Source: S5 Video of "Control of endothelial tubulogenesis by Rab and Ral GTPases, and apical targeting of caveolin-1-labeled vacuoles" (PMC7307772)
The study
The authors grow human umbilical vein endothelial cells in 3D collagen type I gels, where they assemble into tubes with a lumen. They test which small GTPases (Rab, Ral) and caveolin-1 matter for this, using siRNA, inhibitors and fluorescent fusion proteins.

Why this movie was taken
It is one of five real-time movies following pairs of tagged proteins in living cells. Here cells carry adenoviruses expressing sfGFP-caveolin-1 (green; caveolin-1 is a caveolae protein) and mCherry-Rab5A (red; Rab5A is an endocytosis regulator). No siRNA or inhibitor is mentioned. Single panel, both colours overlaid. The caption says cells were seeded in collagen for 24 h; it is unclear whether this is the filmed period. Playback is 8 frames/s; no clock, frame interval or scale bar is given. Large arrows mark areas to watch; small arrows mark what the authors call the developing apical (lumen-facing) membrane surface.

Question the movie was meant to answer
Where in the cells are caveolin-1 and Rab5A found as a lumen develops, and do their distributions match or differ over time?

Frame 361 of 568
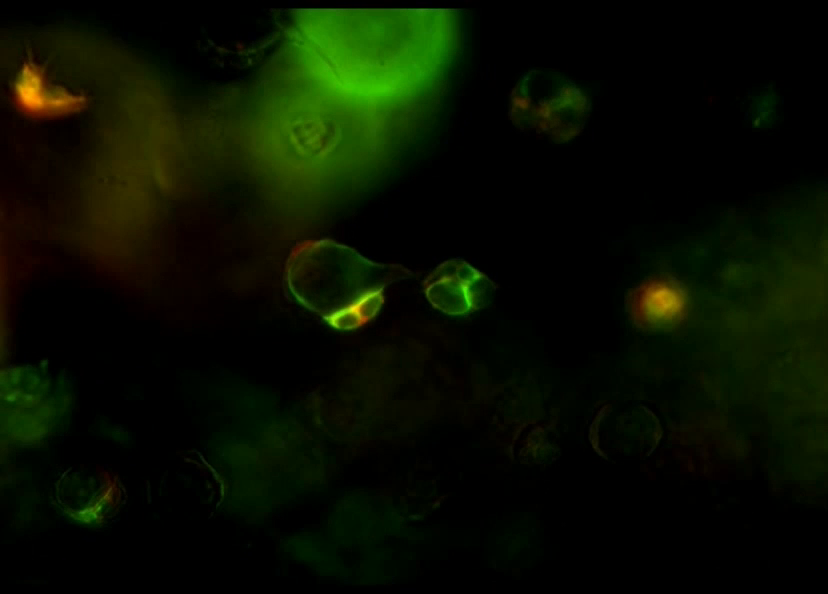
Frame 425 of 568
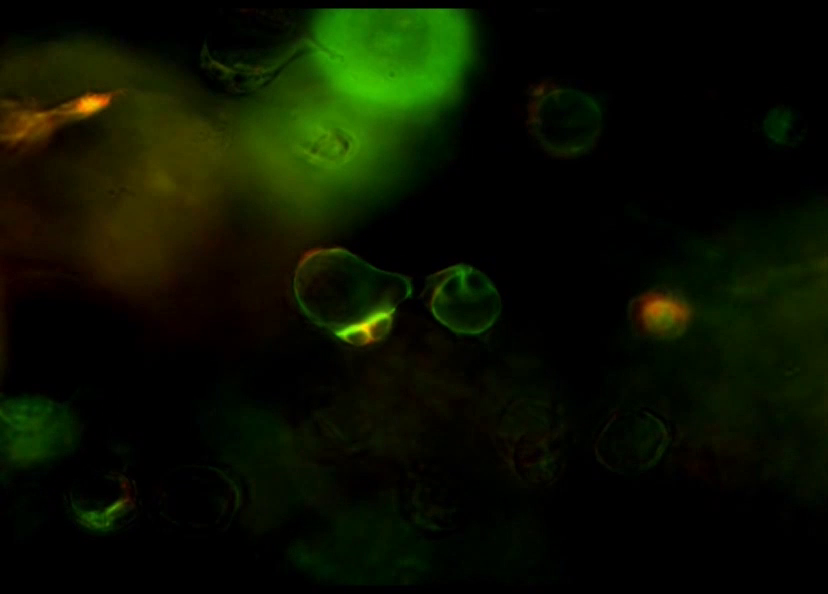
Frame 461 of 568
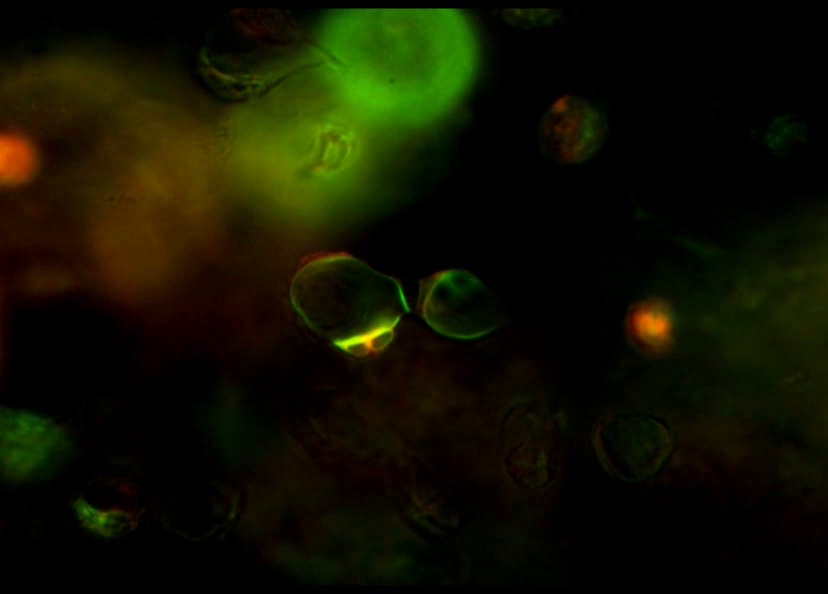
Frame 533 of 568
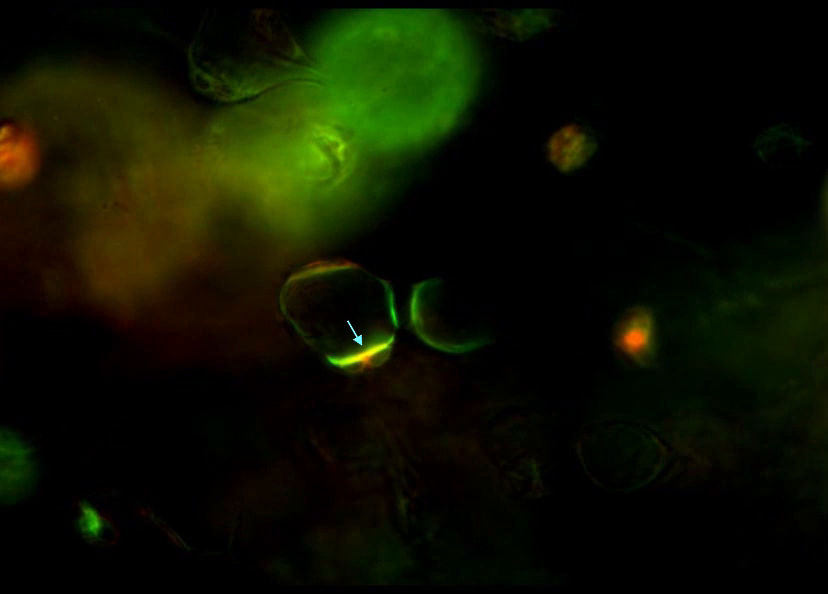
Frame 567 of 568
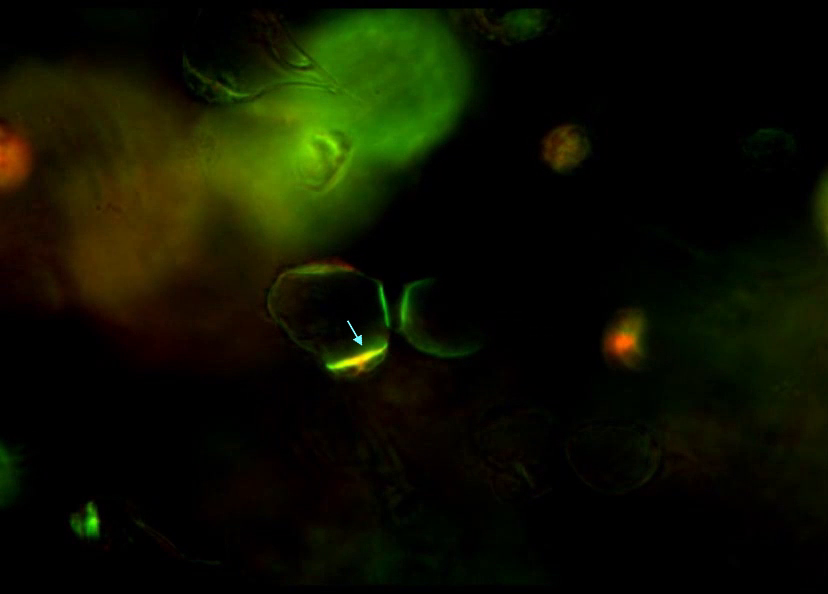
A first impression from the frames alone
The caveolin-1/Rab5A overlap on the apical line may be signal from two different cells. Seen: overlap is strongest over the middle of the line, above the lower cell's Rab5A-rich material, while one end of the same continuous line carries mainly caveolin-1. The upper cell's other thin walls also carry little Rab5A, and the lower cell was richer in Rab5A from frame 1. Inference: caveolin-1 from one membrane and Rab5A from the neighbour's cytoplasm could be superimposed, so the overlap would not report shared vesicles. This bears directly on the movie's question.

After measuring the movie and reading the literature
Overlap can arise within one double-labelled cell
Where two tagged proteins seem to overlap along the edge of one forming blood-vessel cavity, the cell under that edge carries both tags and shows overlap inside itself too, so two cells are not needed to explain it, although these blurred images cannot rule out a share from the neighbour.

The decisive test, single-colour cells mixed with this protein pair or higher resolution, does not exist in these data. What follows concerns one contact in one movie.

As endothelial cells hollow out, the paper expects caveolin-1 on the cavity-facing membrane and Rab5A in the cytoplasm beneath. In S5 a yellow line forms between a large cavity and a small lower cell. The first reader asked whether green from the upper cell and red from the lower are merely superimposed.

The pattern is real. In 4 of 4 profiled frames, red relative to green is about 0.4-0.5 at the left end, 1.02-1.09 in the middle and 0.5-0.7 at the right, peaking over a red wedge in the lower cell. The lower cell is relatively redder from the start, 0.87 against 0.48. The upper cell's walls are not uniformly red-poor: its right-hand wall is 0.17-0.19, its cap 0.8-1.5.

The reader left out that the lower cell is strongly green too (112 against 122). Its inner septum, away from the upper cell, shows coincident colours in 5 of 5 frames. In 3 of 3 S5 cells without a touching labelled neighbour, 75-100% of the greenest tenth of pixels fall in the reddest quarter; in 2 of 2 S3 cells, 63-98%. So overlap does not need two cells.

Several results weaken this. Two of the three S5 cells are blurred, and the sharp one is so red-poor that bleed-through may contribute. In the lower cell, overlap is only 53% in frame 73 and reaches 95% in frame 190, as contact grows. Red and green peaks on the line lie within 0-1 px, inside the registration error, and kymographs show one band. In one S4 contact between a red-dominant Cdc42 cell and a green-dominant RalA cell, the peaks coincide and the green share is above that of the red cell's free wall in 4 of 4 frames. Superposition is therefore plausible there, although the green could be the red cell's own. That partition later disappears and each end of the cavity keeps its colour.

The paper already describes apical caveolin-1 with cytoplasmic or subapical Rab5A; Fig 10D shows such layering with RalA. Cell of origin is not discussed in what I read.

I judge that this line is mainly an apical layer over Rab5A-rich cytoplasm of one double-labelled cell (about 65%), with a possible green share from the neighbour. The layering as cause is inferred. The overlap is not evidence for shared vesicles, but the two-cell explanation is neither required nor excluded.

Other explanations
1. Two-cell superposition as the main source (about 22%). For: lower cell about twice as red relative to green; green ends of the line; overlap in the lower cell rises as contact grows. In the 1 measured S4 contact between a red-dominant and a green-dominant cell, peaks coincide and green/red at the contact is about 0.4, 0.42, 0.65, 0.58 (frames 180, 210, 260, 300) against about 0.09, 0.26, 0.31, 0.33 at the red cell's free wall. Against: the lower cell has its own green, and overlap occurs away from the contact. The S4 partition disappears between frames 300 and 330 and the two ends keep their colours; whether the S5 wall was still two membranes at frame 437 is not visible. 
2. Both proteins on the same membrane or vesicles in the lower cell (about 10%). For: coincident peaks. Against: red spreads into the wedge and falls toward the ends while green stays high. Untestable at this resolution. 
3. Bleed-through or clipping alone (about 3%). Against: bright green wall with R/G of only 0.17-0.19. Clipping does exaggerate the yellow.

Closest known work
Nearest: PMC7307772 (opened), the source itself: apical caveolin-1 against cytoplasmic or subapical Rab5A, which predicts adjacency within one cell. Left as new: only the caution about cell of origin at this one contact, untested. 
PMC5598984 (opened, passages): apical Src-labelled membrane over a subapical tubulin network in the same system; different proteins. 
PMC9986827 (opened, passages): Rab5 overlaps little with caveolin-1 in cortical neurons, Rab21 does, and earlier reports of Rab5/caveolin-1 interaction are cited; different cells. 
PMC5244660 (not opened; abstract opening): correlation coefficients can be high for molecules in different organelles; general warning.

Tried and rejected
Red-green shift across the line as a sign of two layers: the red upper edge lies about 1 px toward the lower cell, within the registration error; not usable. 
Kymographs at three positions: one band only, with focus jumps around frames 217-270 and a dark gap near 395; neither a persistent partition nor its loss could be shown. 
A check failed and was replaced by a check. 
A check used misplaced boxes for isolated cells; discarded and repeated as a check. 
The 7 px cap shift in frame 437 was discarded as haze. 
S4 frame 340 has no contact wall to measure.

